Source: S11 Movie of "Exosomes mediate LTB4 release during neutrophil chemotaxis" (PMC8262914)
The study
The authors use neutrophils from human blood and a neutrophil-like cell line to ask how the secondary attractant leukotriene B4 (LTB4) leaves cells, and whether extracellular vesicles called exosomes are involved in signalling between migrating cells.

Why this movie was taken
It tests GW4869, an inhibitor of neutral sphingomyelinase that is known to block exosome production. Neutrophils migrate under agarose, on a gelatin-coated surface, in a gradient of the attractant fMLP (about 50 pM/µm). There are three panels. Left: cells given only the solvent DMSO, dyed with cytotracker red. Middle: GW4869-treated cells, dyed red. Right: a mixture of DMSO cells (green) and GW4869 cells (red). The dyes only mark which cells are which; they do not report signalling. Time-lapse with a 10x objective, one image every 60 s for 40 min; images are repeated in the file (121 frames, about 41 distinct). No clock or scale bar is printed, and the direction of the fMLP source is not labelled.

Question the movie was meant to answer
How do GW4869-treated neutrophils move in an fMLP gradient, alone and mixed with untreated cells, compared with untreated cells?

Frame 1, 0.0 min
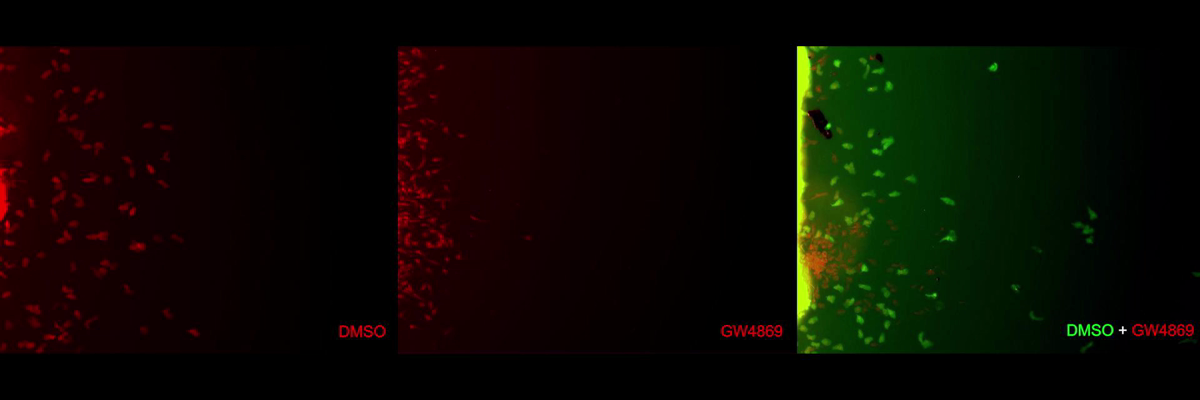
Neutrophils are squeezing out of a loading well into the thin space between gelatin and agarose, and should crawl up the fMLP gradient. fMLP binds formyl peptide receptors, which drive actin-rich protrusion at the front and myosin-based contraction at the rear. In earlier work, fMLP-stimulated neutrophils also release LTB4, which recruits neighbours and relays the signal to cells further back. GW4869 blocks neutral sphingomyelinase, whose ceramide helps exosomes form; if exosomes carry LTB4 or its synthetic enzymes, the drug should weaken this relay. The mixture asks whether untreated neighbours can supply what treated cells lack.

Migration has already begun, so this is not a common starting line. DMSO cells have dispersed well beyond the well, many of them elongated, whereas GW4869 cells alone remain mostly crowded beside it, with only a few ahead. In the mixture, DMSO cells are polarised, several with broad fronts and narrow tails, and a few lead far out, which suggests the fMLP source lies opposite the well. Many GW4869 cells sit in a rounded cluster at the well edge, yet dimmer ones are scattered among the DMSO cells, possibly a partial rescue. Unequal loading or earlier delay could also produce these distributions; one frame cannot show speed or direction.

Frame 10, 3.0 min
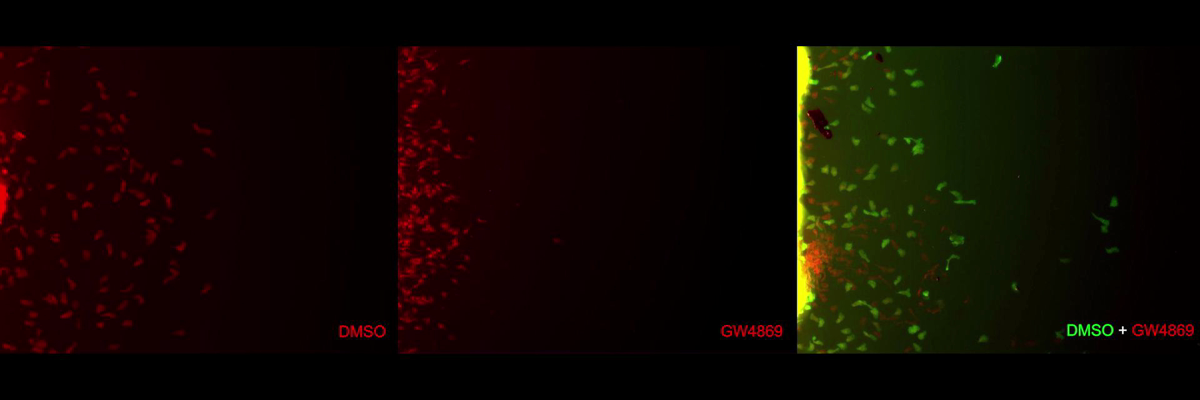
The DMSO neutrophils crawl steadily up the presumed fMLP gradient: the leading pair moves away from the well by at least a body length per minute, and the cells behind advance too. This supports a source opposite the well. GW4869 cells alone also advance, but as a dense band in which most cells creep only a fraction of a body length per minute. One cell far ahead of that band keeps a straight outward path at about a body length per minute, nearly the DMSO pace, so the drug has not abolished fMLP sensing or motility in every cell. Loss of the cells' own LTB4 feedback or of relay from neighbours could slow the band, but so could a direct drug effect.

In the mixture, GW4869 cells peel from the outer side of the cluster, elongating and streaming out among DMSO cells, although the core persists. Farther out, several of them gather around a small fixed speck, perhaps debris, and linger there. Some of their increased visibility reflects an exposure shift after the first frame. The streaming is consistent with help from untreated neighbours. DMSO cells progress unevenly: several advance, one trailing a long tail that probably detaches slowly, and a few stay nearly in place.

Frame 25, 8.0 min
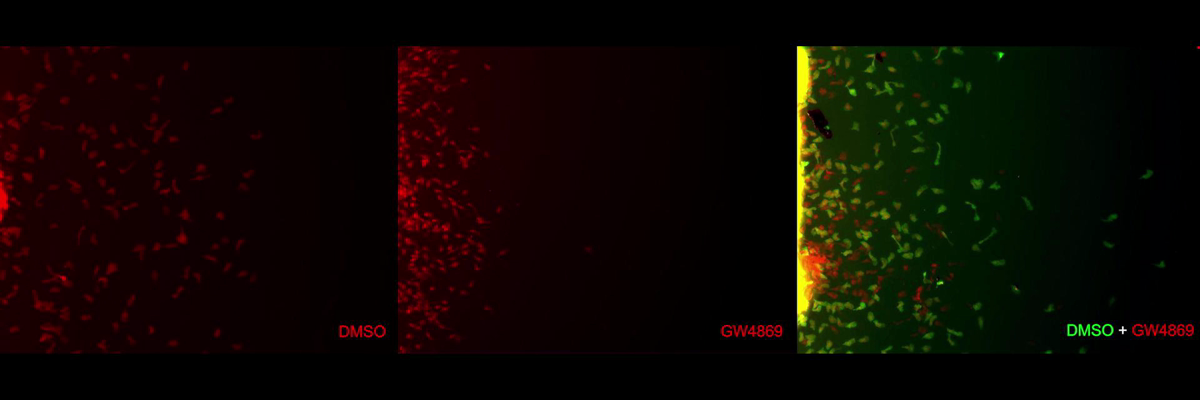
Both populations keep chemotaxing away from the well, and the gap between them widens. DMSO neutrophils advance as a dispersed, polarised group whose front gains about four cell lengths, while others follow behind. GW4869 cells alone remain a dense band whose front gains perhaps half that, and most cells within it shift little from minute to minute. Their isolated leader still crawls straight outward, now somewhat slower than the DMSO leaders, so gradient sensing survives the drug. Slow crawling by the majority is therefore part of the lag, whatever becomes of recruitment from behind.

The mixture offers qualified evidence of rescue. More GW4869 cells spread from the cluster, and one apparently moves steadily outward at nearly the DMSO pace, perhaps using LTB4 supplied by neighbours. Yet a GW4869 group stays gathered around the fixed speck while DMSO cells mostly pass by, and the cluster core remains. An adhesive or damaged object could hold them there. The last image's stronger GW4869-dye signal exaggerates their number and tints many DMSO cells, blurring identities. Far ahead, two DMSO cells advance while a third stalls, so untreated cells also vary in persistence.

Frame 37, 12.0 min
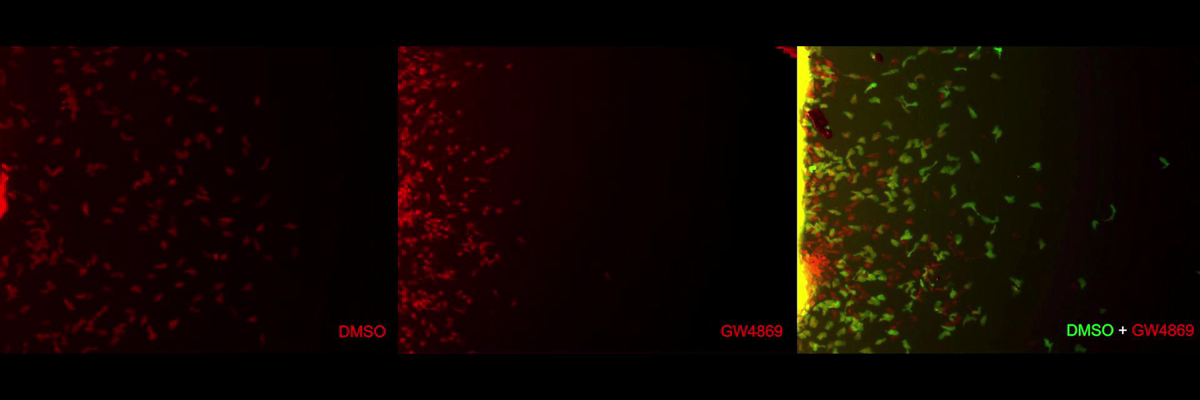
Chemotaxis continues at different paces, with DMSO cells still gaining more ground. DMSO neutrophils alone stay dispersed as their front pushes outward. GW4869 cells alone also advance, but gain somewhat less and stay concentrated near the well. Their isolated leader now veers sideways as much as outward, so it no longer holds the earlier straight path. With no near neighbours, it may be steering on fMLP without an LTB4 relay, though one cell cannot show this.

In the mixture, more elongated DMSO cells fill the zone beside the well, some in close groups. That would fit relayed recruitment, but fMLP acting directly on late-emerging cells could do the same. Smaller, often rounder GW4869 cells are interspersed well beyond the persistent cluster, leaving partial rescue possible; their fading and reappearance reflects changing channel brightness. Far ahead, one DMSO leader advances and another leaves the field, while a third stays nearly in place with a long, curved tail, probably from poor rear retraction.

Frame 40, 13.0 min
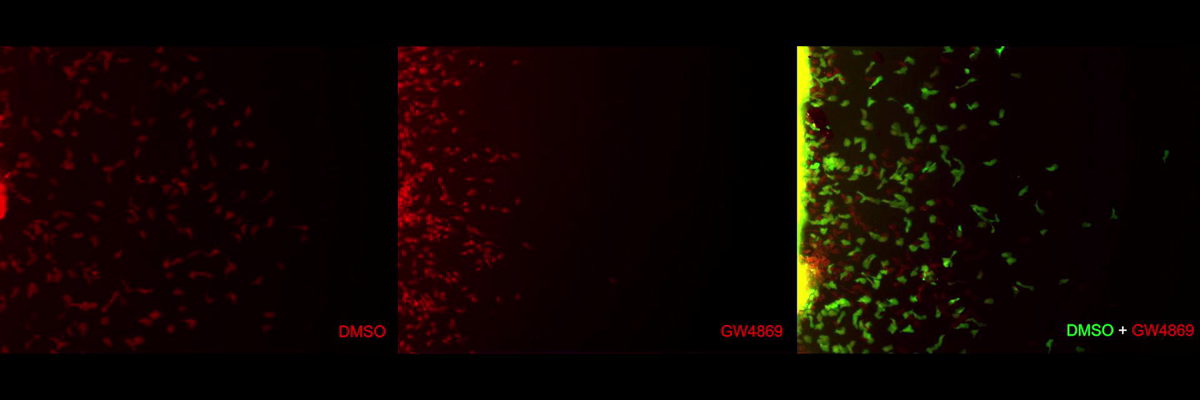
Both populations keep chemotaxing with the same disparity: the foremost DMSO neutrophils gain about one body length, the GW4869 front roughly half that. The isolated GW4869 leader still crawls outward and sideways, so its drift persists without its motility being lost.

In the mixture, the far-forward DMSO cell with the long, curved tail becomes compact while its front hardly advances. Its rear has probably retracted through myosin contraction and loss of adhesion, so the poor retraction inferred earlier looks like a delay. The farthest DMSO cell moves mainly sideways, though one behind it advances quickly.

Beside the well, elongated DMSO cells have drawn into a compact clump, while others farther out lie end to end. Local LTB4 attraction could produce both arrangements, but crowding or chance contact could too. GW4869 cells remain interspersed, some stretched, and their cluster core persists. Their weaker signal reflects a drop in red-channel brightness, so this interval cannot test rescue.

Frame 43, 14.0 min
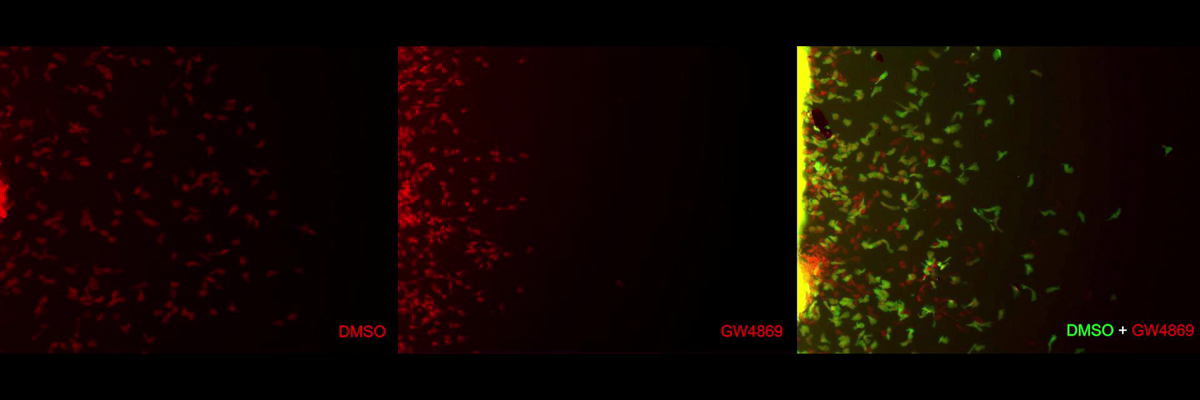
Chemotaxis continues, but the local cell groupings in the mixture prove short-lived. The compact DMSO clump beside the well has broken up into separate, mostly elongated cells within this minute. The clump noted at 13.0 min therefore looks more like brief crowding than a stable, self-reinforcing LTB4 focus.

Farther out, DMSO neutrophils have joined the fixed speck where GW4869 cells gathered earlier: several now surround bright fragments, with GW4869 cells among and just behind them. Such a knot could be an early swarm, which in other work is amplified by LTB4, perhaps around a damaged cell. Because treated cells collected here first and the object predates the knot, trapping or adhesion is at least as likely. The tint on DMSO cells and the greater visibility of GW4869 cells largely reflect brightening of the GW4869-dye channel.

Among the far-forward DMSO cells, one gains about a body length while the two farthest barely advance. Alone, the DMSO front and the isolated GW4869 cell edge outward, whereas the main GW4869 front hardly moves.

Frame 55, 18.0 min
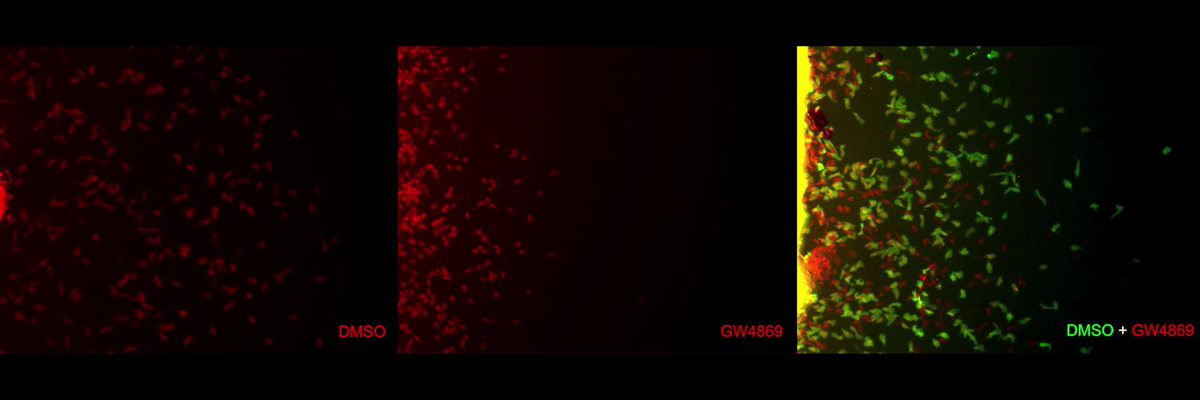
Some GW4869 neutrophils alone crawl as well as untreated cells, while the majority nearly stop. Over these four minutes the foremost cell of their fringe gains about three body lengths, at least matching the foremost DMSO cells, each of which moves a body length or two. Behind it, most cells of the dense band stay within a small fraction of a body length from one minute to the next, whereas DMSO cells keep exchanging places and catching up with their leaders. The lag thus comes largely from slow crawling in the majority. In other work LTB4 also acts on the cell that releases it, sharpening polarity and persistence (PMC12922757), so losing that feedback could contribute, as could a direct effect of the drug.

In the mixture, the small mixed knot persists without growing: DMSO cells come and go around it while several GW4869 cells remain. This weakens the idea of an amplifying swarm. Another DMSO clump forms near the well and disperses within minutes. Some GW4869 cells stretch into thin, outward-directed shapes among the DMSO cells, and a few dim ones now lie among the forward DMSO cells, although their dense cluster stays at the well edge. The farthest DMSO cell has become compact and stalled, while the broad DMSO front behind it advances.

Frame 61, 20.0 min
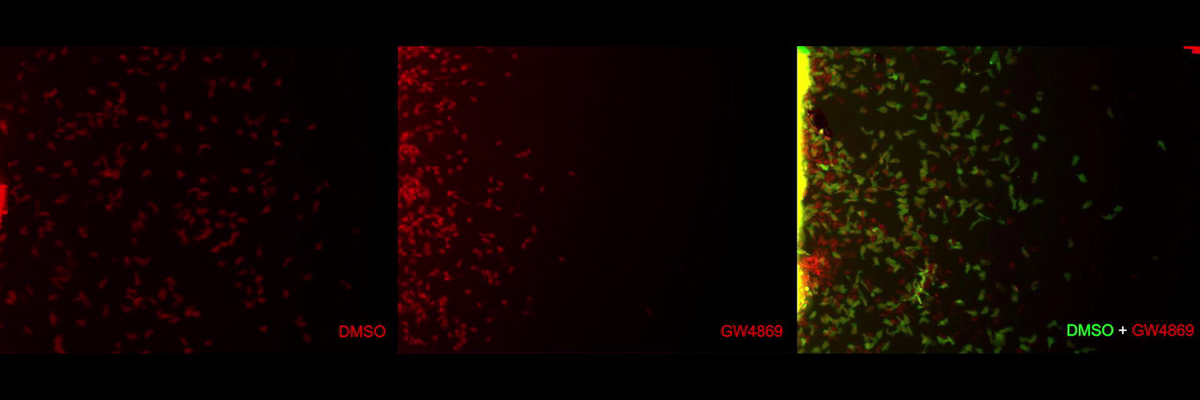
The mixed knot now grows, which revises the 18.0 min view that it was not amplifying. Over two minutes more DMSO neutrophils, many stretched and touching, converge beside the fragments and form a branched chain, with GW4869 cells staying alongside and among them. This is the strongest sign so far of local attraction overriding the outward fMLP cue. LTB4 released there, perhaps around a damaged cell, could explain it; adhesion or a physical obstacle could too, and the dyes cannot tell these apart. Elsewhere, the rosette of DMSO cells near the well has dispersed, so most contacts remain brief.

The GW4869 cluster at the well edge looks smaller and looser, with treated cells around it, so some are probably still leaving, though dimmer signal contributes.

Alone, the DMSO front gains roughly two body lengths. One GW4869 front cell moves nearly as well, but most treated cells stay near the well and the isolated leader still drifts sideways and outward.

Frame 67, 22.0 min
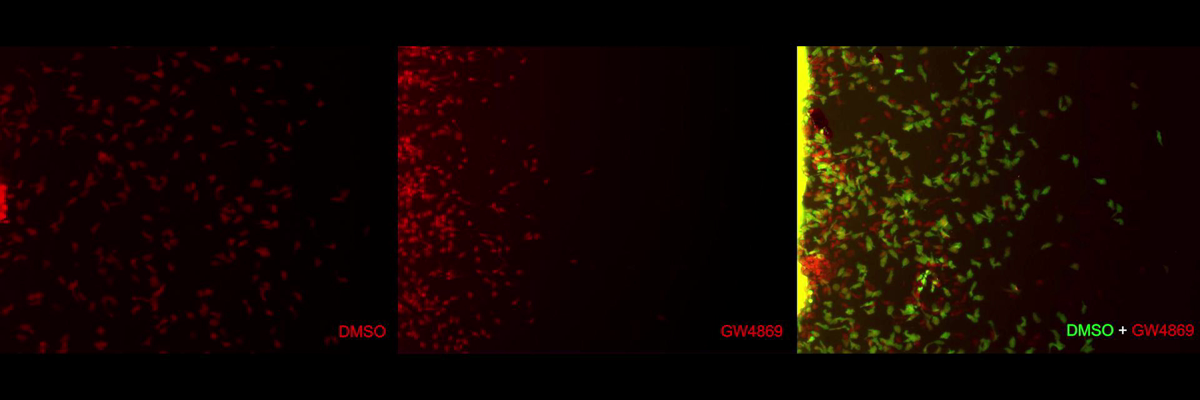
The gathering in the mixture changes shape rather than emptying. The branched chain of DMSO neutrophils loses its outlying branches and tightens into a short arc on the well-facing side of the fixed speck, with more GW4869 cells lined up along it. Recruitment therefore does not depend on the cells' dye group, and the arc hugging one fixed place suggests that cells are held by a local object as well as, or instead of, by LTB4.

Elsewhere, a side-by-side column of DMSO cells dissolves within a minute and other small groups form, so contacts turn over quickly. DMSO and GW4869 cells crowd together along the well edge beyond the cluster. GW4869 cells also lie far out, including a dim one among the foremost cells. They move from minute to minute in steps like those of their DMSO neighbours, unlike GW4869 cells alone, which favours rescue, although uneven brightness in the two dye channels limits counting. The farthest DMSO cells stall while one behind them advances.

Alone, the foremost fringe GW4869 cell gains one to two body lengths, but the band behind barely moves.

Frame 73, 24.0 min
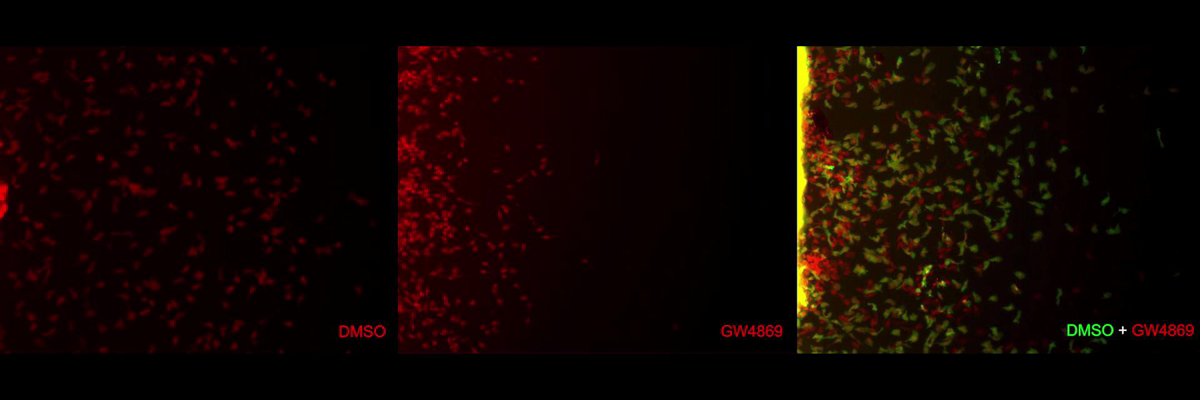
Chemotaxis continues, and the GW4869 population alone still lags even though its scouts crawl well. The foremost treated cells, including the isolated leader, gain about a body length, not far short of the DMSO front, but the band by the well hardly changes position. New treated cells keep entering it, so the shortfall is in moving onward more than in leaving the well. A mobile minority within a slow majority describes this better than a uniform delay; lost LTB4 feedback, weaker relay or direct drug action could each produce it.

In the mixture, contacts among DMSO neutrophils keep turning over. Near the well, a loose ring of them closes into a compact rosette, and another small clump forms closer to the edge. Around the fixed speck, GW4869 cells lining the arc at 22–23 min have mostly left by 24 min, leaving a short DMSO chain. Its recurrence at one spot suggests a persistent local cue or adhesive obstacle rather than a self-amplifying swarm.

GW4869 cells are intermingled with DMSO cells from the well edge to near the front, and away from the edge cluster they travel as far per minute as their neighbours. This is good evidence that treated cells can move when untreated cells surround them. The farthest DMSO cells hardly advance.

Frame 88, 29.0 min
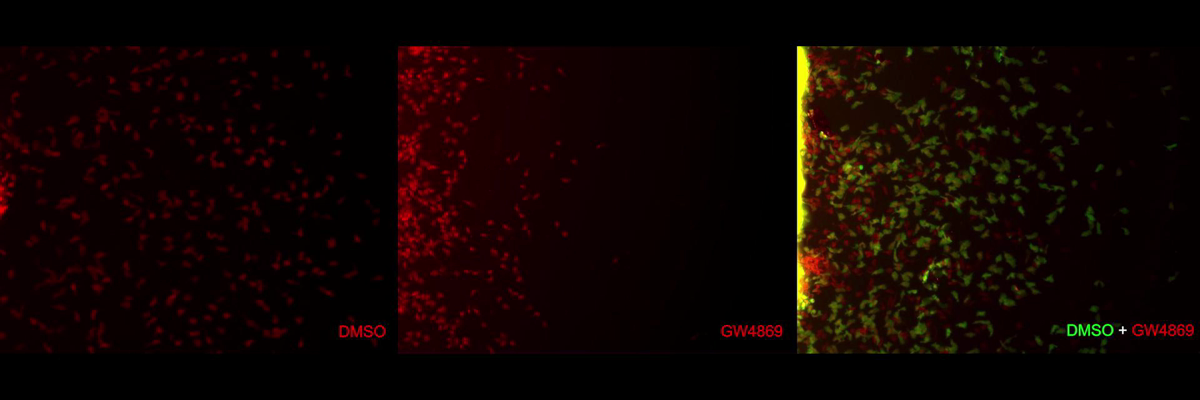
The GW4869 neutrophils alone show that directional crawling survives in a minority while the majority has almost halted. One scout gains about three cell lengths straight outward. The original leader, farther out and dimmer, gains about two and still drifts sideways, and another scout stalls and turns aside. The fringe thickens slowly, but about half the cells in the band shift by no more than a small fraction of a body length per minute, and those that move still tend outward. DMSO cells, which cover a body length or more each minute, now spread almost evenly to the far side. The deficit therefore includes weak motility in most treated cells, without lost fMLP sensing.

In the mixture, the broad DMSO front pushes outward, and GW4869 cells now travel within it: about a fifth of them lie in the outer half of the field, against a quarter of DMSO cells. Their minute-to-minute steps resemble those of DMSO cells, so neighbours appear to restore movement; LTB4 is the likely but unseen agent. Their well-edge cluster persists, so not every cell responds.

Behind the front, DMSO neutrophils converge into a compact rosette by 27 min, loosen into a line, then separate. Cells stay gathered at the fixed speck, tightly at 25–26 min and more loosely by 29 min. Brief LTB4 pulses could do this, as could adhesion.

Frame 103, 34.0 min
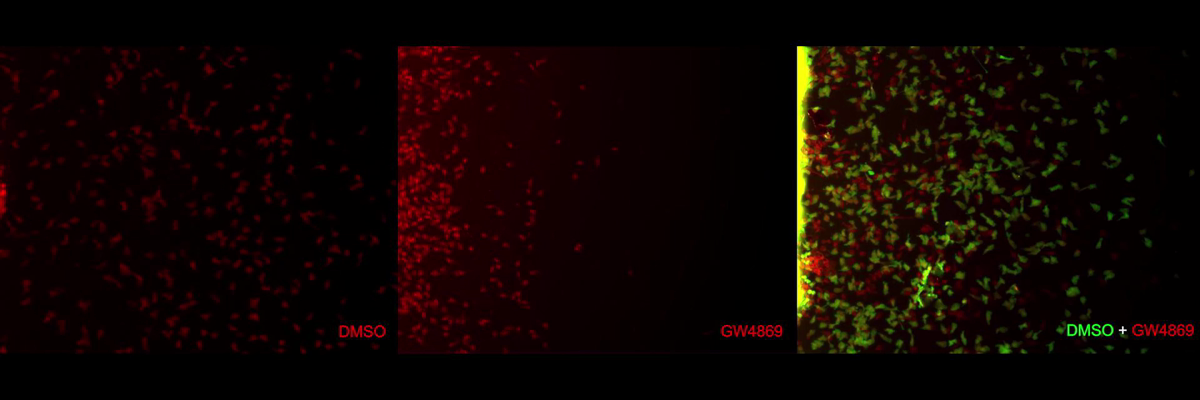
DMSO neutrophils in the mixture build the most sustained gathering so far. From about 31 min, stretched cells accumulate beside the fixed speck, and by 33–34 min they form a dense, bright chain several cells long, along the same line as the earlier gatherings. Overall DMSO-dye brightening contributes, but the chain outshines its neighbours, probably because cells overlap. Its return to one spot favours a local object or cue, perhaps with LTB4 reinforced by arriving cells, though adhesion alone remains possible. Few GW4869 cells are visible within the chain, while many crawl nearby. A smaller ring of DMSO cells forms farther out.

Outward chemotaxis continues: the DMSO front in the mixture advances, and DMSO cells alone stay widely spread, with some touching in short lines. GW4869 cells alone still lag: a leading scout gains only about a body length, partly sideways, the original leader fades into the dim margin, and the main band barely moves. In the mixture, by contrast, about a quarter of GW4869 cells now lie in the outer half of the field, close to the DMSO share. Rescue of movement is therefore extensive, although treated cells in the well-edge cluster still stay behind.

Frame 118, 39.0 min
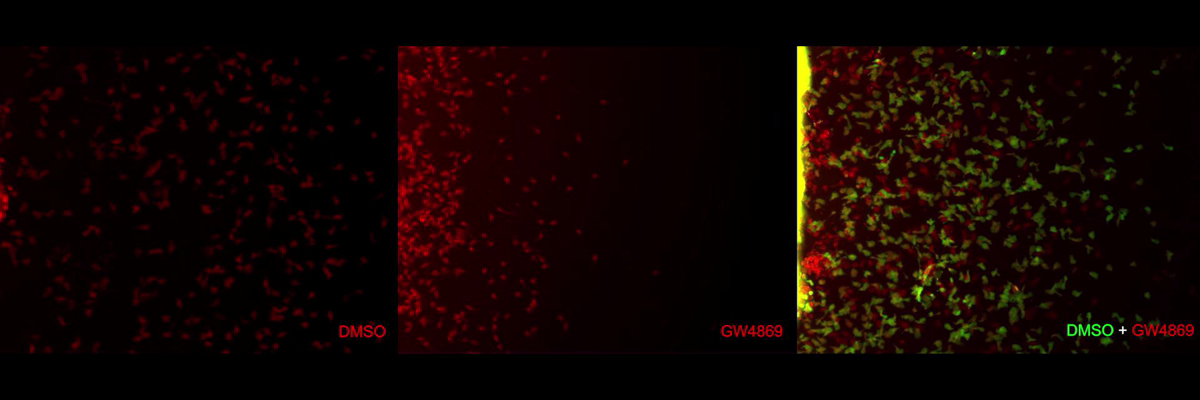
The DMSO neutrophils in the mixture hold their dense chain beside the fixed speck through about 38 min, most densely near 36 min, but by 39 min it has partly come apart, leaving a shorter remnant with GW4869-dyed material in it. Lasting about six minutes, it outlived earlier contacts. Local LTB4 reinforced by arriving cells could have sustained it, with outward fMLP pull winning once that signal faded; release from an adhesive tangle is also possible.

The smaller ring of DMSO cells disperses by about 35 min. Nearer the well, a bright, compact DMSO-dyed body shifts with the cells around it, and DMSO cells briefly crowd there near 37 min. Two such bodies are visible by 38 min, perhaps fragments carried by passing neutrophils, yet no lasting swarm forms.

GW4869 cells alone repeat the same split: the foremost clear scout crawls two to three cell lengths outward and a slowly growing fringe follows, while most stay nearly motionless in the band by the well. In the mixture, treated cells remain dispersed among DMSO cells almost to the front, although fewer are among the very foremost, and their well-edge clusters persist. Untreated neighbours thus coincide with renewed movement in many treated cells, not all.

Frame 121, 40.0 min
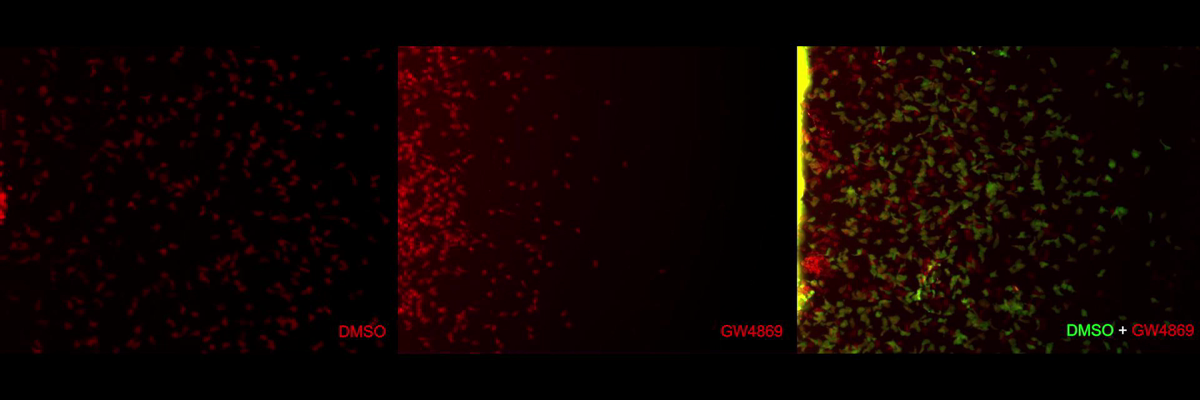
The GW4869 neutrophils alone end as they have behaved throughout: the foremost clear scout gains just under a body length, other scouts stay nearly in place or shift sideways, and most cells remain almost motionless in the band by the well. DMSO cells alone are still spread to the far side.

In the mixture, the gathering at the fixed speck shrinks further as the DMSO remnant thins and the GW4869-dyed streak breaks into smaller pieces, so whatever held cells there is still losing to the outward cue. The two compact DMSO-dyed bodies near the well keep their places during this minute while the stretched cells touching them move off. They no longer attract neighbours strongly.

GW4869 cells remain interspersed from the well to near the front, somewhat fewer at the outermost edge, and their well-edge cluster persists. Overall, treated cells left alone keep their direction but mostly lose their pace, whereas treated cells among untreated neighbours move and spread nearly as DMSO cells do. That is what LTB4 supplied by neighbours would predict. Unequal starting positions, brightness differences and a direct drug effect on motility remain as cautions.

